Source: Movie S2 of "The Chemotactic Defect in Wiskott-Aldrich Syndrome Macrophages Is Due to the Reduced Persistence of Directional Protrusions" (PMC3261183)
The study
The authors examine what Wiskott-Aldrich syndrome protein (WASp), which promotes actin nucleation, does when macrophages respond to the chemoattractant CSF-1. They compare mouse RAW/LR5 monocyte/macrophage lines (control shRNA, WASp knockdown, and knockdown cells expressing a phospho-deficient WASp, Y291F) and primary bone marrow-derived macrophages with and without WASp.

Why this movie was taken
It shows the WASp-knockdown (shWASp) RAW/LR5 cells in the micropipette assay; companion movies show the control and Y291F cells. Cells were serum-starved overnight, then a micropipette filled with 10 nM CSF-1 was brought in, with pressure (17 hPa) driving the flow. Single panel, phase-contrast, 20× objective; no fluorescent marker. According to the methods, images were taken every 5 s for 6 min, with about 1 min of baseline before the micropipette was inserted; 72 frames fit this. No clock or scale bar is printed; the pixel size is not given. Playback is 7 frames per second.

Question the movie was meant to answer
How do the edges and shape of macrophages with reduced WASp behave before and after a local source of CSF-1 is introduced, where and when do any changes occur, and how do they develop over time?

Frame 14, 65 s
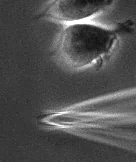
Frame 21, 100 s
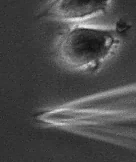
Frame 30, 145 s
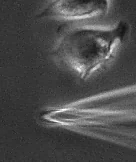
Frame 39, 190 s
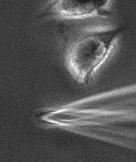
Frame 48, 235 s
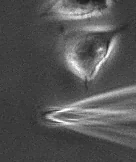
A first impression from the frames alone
A coiled process recurs at one place and leaves a dark spot there after the margin has withdrawn. Frames: a dark process appears here at about 80 s and looks like a small ring at 90 s. It fades, then returns at almost the same place from 140 s as an arc that rounds up by 180 s. A fainter spot stays there until about 260 s, although the diffuse margin has moved away from it by 170 s. The notes follow the coil to 180 s but not the lasting spot. Established: migrating cells can leave adhesion-held retraction fibres or membrane remnants. Inference: this could be an adhesion-anchored remnant of one cell, a tether between the two, or a process standing upright and seen end-on. A fixed adhesive site would be notable in a cell whose front was poorly held. Debris fixed to the substrate is a real alternative.

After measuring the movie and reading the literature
Curling cell-edge process fades, returns, then merges away
In one event beside the contact between two WASp-depleted macrophages, a small dark process curls from an arc into an almost closed ring, shrinks to a dot at nearly the same place and, over a minute later, disappears at the edge of the lower cell, which looks like ordinary edge ruffling or curling rather than a piece left stuck to the dish.

What cannot be tested comes first: this is one event, in phase contrast, without a membrane, actin or adhesion marker, so what the object is, which cell owns it and whether it is stuck down remain open.

The event itself is real. At the left corner of the contact between two WASp-knockdown macrophages nothing is present for 50 s. A faint streak shows at 55 s, before the pipette is seen, and again at 70-90 s. It then sinks into the shading; by the depth test this first episode is weak. From about 140 s a dark arc forms at almost the same place. It lies 16-19 grey levels below its surroundings at 150-175 s, against at most 2.8 in empty field and 3.3 along the diffuse margin. By 180 s it is nearly a ring, though at most 71% of the circle is dark. It dims at 195-205 s, returns as a dot at 225-260 s and is gone by 285 s. The first reader's description holds, except that the '90 s ring' is a hook.

The idea of a remnant left by a departed margin is weak. The bright halo edge moves in by about 10 px but comes back to the dot's column by 255 s, and a fainter edge stays outside throughout. The dot keeps x within 3 px from 140 to 265 s, which would suit a local hold, but it slips about 4 px downwards by 245 s and further later. That slip accompanies the upper cell's edge, not the lower cell's stationary top line. This counts against my first view that the lower cell draws it in, and raises the chance that the late dot is partly shaped by the upper cell's halo.

The best explanation, about 0.6, is an ordinary ruffle or short process that curls at a free cell corner, shrinks and merges with the neighbouring edges. In 1 of 4 other movies, the control, a corner process forms a similar knob at 100-180 s and is gone by 215 s. The lasting dot recurs in none of the four. Nothing therefore links the event to loss of WASp. A circular ruffle is a serious alternative for the arc: such ruffles are known in M-CSF-stimulated macrophages, but no bright vesicle follows here. Coiling filopodia are also known.

All figures and the table of the source paper were viewed. They measure pipette-facing protrusions, F-actin, ruffling index and blots; this corner is neither plotted nor, in the passages read, mentioned. What is left as new is one dark dot that outlasts its ring by about a minute: a small case of a known kind.

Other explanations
1) Circular ruffle or macropinocytic cup for the 145-185 s phase: about 0.25, partly compatible with the main reading. For: C-to-near-ring over about 40 s; M-CSF-driven ruffles close into cups within about 60 s in selected cases. Against: at most 0.71 of the ring dark; no phase-bright vesicle seen moving in; a dark dot stays.
2) Adhesion-anchored remnant or retraction-fibre tip: about 0.13. For: x within 3 px from 140 to 265 s. Against: it slips 4 px by 245 s and further later, it weakens and re-sharpens, the bright margin returns to it, no fibre is resolved at 205-235 s. Adhesion not imaged.
3) Tether between the cells: about 0.1. For: it moves down with the upper cell's edge. Against: no strand to the upper cell is resolved.
4) Debris: about 0.07. Against: absent at baseline, changes shape, recurs. A particle carried by pipette flow is not wholly excluded.
5) Gap between two phase halos, focus or compression effect: under 0.05 for the arc; about 0.2 for the dim dot after 195 s, because its late shift follows the upper cell's halo edge and the arc rises with a general loss of halo at 140-150 s. Against: depth up to 16.5 against at most 3.3 on halo margins; but none of those null boxes lay between two facing halos.
(The rivals overlap and need not sum to one.)

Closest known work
Nearest: PMC4310286 (opened in passages). M-CSF after growth-factor deprivation raises marginal ruffles that often form circular ruffles and close into macropinosomes, followed in phase contrast. Same: stimulus, macrophages, optics, curving ruffle, time scale. Differs: vesicle formation there, none seen here. What is left as new is only a dark dot that stays near the site for about a minute after the ring fades, in 1 event.
PMC4179697 (opened in passages): many sheet ruffles recede, some become circular. Same behaviour, no lasting dot.
PMC8960877 (opened in passages): filopodia rotate, buckle and coil over minutes, in 3D fluorescence and other cells; a helix cannot be shown here.
PMC9950420 and PMC11473597 (not opened, listing only): swellings on retraction fibres (migrasomes); here no fibre is resolved and the dot shifts.
PMC3261183 (source, opened): no such structure described in the passages and figures viewed.

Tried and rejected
- Difference-of-Gaussians darkness: also high beside bright halos at baseline and after 300 s; replaced by the closed-minimum depth test.
- Null for that test: empty field (max 2.8) and diffuse margin (max 3.3); a true gap between two facing halos has no matched null.
- Unconstrained ring fit drifted onto halo; constrained fit used only to 190 s.
- Drift from the upper-cell spike: not trusted before frame 18 or after 54.
- Claim that the lower cell draws the dot in: withdrawn after the co-motion test.
- Claim that the margin left for good, and that there is a ring at 90 s: rejected.
- Link to loss of WASp: not testable (one movie per genotype; the close match is in the control).
- Physical size: not reported, no scale.

